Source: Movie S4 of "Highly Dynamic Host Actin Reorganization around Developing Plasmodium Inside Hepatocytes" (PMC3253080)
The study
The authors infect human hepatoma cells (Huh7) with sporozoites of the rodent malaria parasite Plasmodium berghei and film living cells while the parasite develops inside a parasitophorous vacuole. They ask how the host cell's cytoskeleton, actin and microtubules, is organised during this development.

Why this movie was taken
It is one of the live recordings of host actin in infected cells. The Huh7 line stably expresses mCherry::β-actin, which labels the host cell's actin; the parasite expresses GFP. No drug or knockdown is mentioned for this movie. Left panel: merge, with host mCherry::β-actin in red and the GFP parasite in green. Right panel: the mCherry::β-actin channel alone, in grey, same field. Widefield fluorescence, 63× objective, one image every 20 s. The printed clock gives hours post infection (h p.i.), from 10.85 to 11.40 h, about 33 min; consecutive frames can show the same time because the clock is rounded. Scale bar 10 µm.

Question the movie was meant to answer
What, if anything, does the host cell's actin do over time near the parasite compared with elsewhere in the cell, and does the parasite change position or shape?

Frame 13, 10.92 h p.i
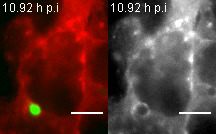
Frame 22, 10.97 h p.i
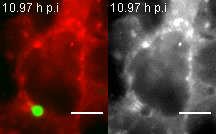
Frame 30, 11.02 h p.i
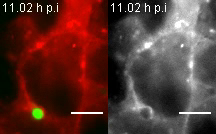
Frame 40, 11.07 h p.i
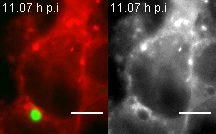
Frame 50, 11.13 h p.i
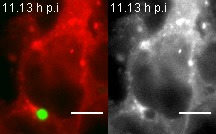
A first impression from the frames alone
Host actin crescents travel around the vacuole again and again instead of coating it. Seen: the bright mCherry-actin arc occupies successive positions around the dark vacuole hole (nuclear flank, far side, outer flank, patch side). The clearest cases are near 10.90-10.95, 11.02-11.04, 11.15-11.18 and 11.18-11.20 h. The near-complete rings at frames 30-34, 56-61, 72-73 and 89 last only a frame or a few. Border foci flicker, stretch or slide but never circle anything. Known: actin flashes and waves occur around some phagosomes and endomembranes in other cells. Inference: the vacuole surface, or the cytosol just beside it, supports an excitable wave of filament assembly and loss. A fixed sample would show partial or full rings that look like separate stable states although they are phases of one process.

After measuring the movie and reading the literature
Host actin crescents sweep around malaria vacuole
In one infected liver cell, a bright arc of host actin repeatedly sweeps part of the way around the malaria parasite's compartment within a minute or so, beside a lasting actin patch, and the authors of the movie had already described this as actin moving around the compartment.

The first reader saw bright arcs of host actin moving around the parasite's vacuole rather than covering it. On the one vacuole in this movie that is correct, in about six episodes, four clockwise and two counter-clockwise. The clearest takes about a minute: the arc is at the top at frame 60, on the far right at 61, along the bottom at 62, at the lower left at 63, and the bottom is dim by 64. Others are at 10-18, 30-36, 55-58 and, reversed, 86-88.

What could not be tested comes first. With one widefield plane, no membrane marker and no inhibitor, I cannot exclude a tilting shell, nor show that this is an excitable wave or that it starts on the membrane. The test for uninterrupted full turns was negative: with the bright left patch masked, the longest run is 172-198°, no longer than in shuffled frames.

Partial sweeps hold up better. Kymographs around the GFP centroid and around the actin hole both have diagonal bands. Successive angular steps keep direction in 18 of 22 cases (hole) and 20 of 20 (GFP), against about half when shuffled (p≤0.001), and in 13 of 13 without the best episode. With the patch masked this weakens to p=0.002-0.086, and one of six decoy circles is nominally persistent (p=0.048). The fastest clear step, 100° in 20 s, is about 0.18 µm/s. Stage shift, whole-cell focus and GFP loss do not explain the arcs.

'Instead of coating' needs a qualification: a lasting actin patch sits at the left for most of the movie, and arcs often leave from it or merge into it. Near-complete rings occur, but my ring metric could not time them.

The behaviour did not repeat in the other vacuoles measured: 0 of 2. S2 is a near-simultaneous flash, and S5 a slowly shifting tail without directional persistence (21 of 46). One bead and one Toxoplasma rim change little.

The source paper reports the finding: asymmetrical clouds 'moving around the vacuole', citing this movie, cycles of polymerization and depolymerization, and under-detection in fixed cells. Figure 3A shows the very sweep at 11.19-11.20 h; Figures 1, 2, 6, S3 and Table S1 add no angular analysis. Repeated flashes on Cryptococcus phagosomes were already known. Only the numbers are added here; a circling wave remains a suggestion.

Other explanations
1. Fixed asymmetric shell rolling or tilting through the focal plane: about 0.13. For: widefield single plane; parasite steps 0.21 µm per frame. Against: the patch stays at the left while arcs sweep; arcs vanish; whole-cell sharpness uncorrelated (r=0.02), which does not exclude local tilt. Not testable here.

2. Separate flickers at neighbouring rim sites, aliased at 20 s: about 0.12. For: steps above 90°, stationary bottom and top arcs at 66-76, weaker persistence once the patch is masked. Against: 18/22 and 20/20 same-direction steps.

3. Centring or registration artefact: about 0.02; arcs are visible in raw uncentred frames.

4. Thin cytoplasm squeezed between vacuole and nucleus: about 0.03; may add to the nuclear-flank arc, but arcs also occur on the outer side.

5. Lasting patch extending arms rather than a rim wave: a possible contributor (frames 36-42, 77-86); overlaps the best explanation and is not excluded.

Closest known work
PMC3253080 (opened; the source) is nearest: same phenomenon, same movie, described as asymmetrical clouds moving around the vacuole. Left as new: only numbers (speed, step persistence, reversal of direction).

PMC2920849 (opened at passages): repeated actin flashes and cages on Cryptococcus phagosomes, WASP-Arp2/3 dependent; cites Yam and Theriot 2004 (Listeria phagosomes) and Liebl and Griffiths 2009 (beads). Same: repeated transient actin on a vacuole. Passages read do not describe travelling arcs.

PMC3469565 (opened at passages): Chlamydia inclusion actin is dynamic but does not flash; contrast.

PMC11076292 (abstract, one reference-list passage) and PMC5056443 (abstract only): cycling actin waves on mitochondria; different target and scale.

Yam and Theriot itself was not found in the search, so whether they saw rotation is unchecked.

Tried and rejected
Fixed handedness: lag-1 asymmetry nominally clockwise (p=0.04 and 0.005) but 4 of 6 episodes only; rejected. Pairwise cross-correlation counts 30 clockwise, 25 counter-clockwise, 27 zero, dominated by weak frames. Full turns: patch-masked run test negative. Generality to other vacuoles: S2 and S5 negative. Ring-coverage metric: not discriminating. My earlier claim that decoys gave shorter runs used differing thresholds; redone with common relative thresholds: decoys 176-456°, S4 655°, but the S4 run itself is then p=0.17. Movie S1 (tubulin) not opened.

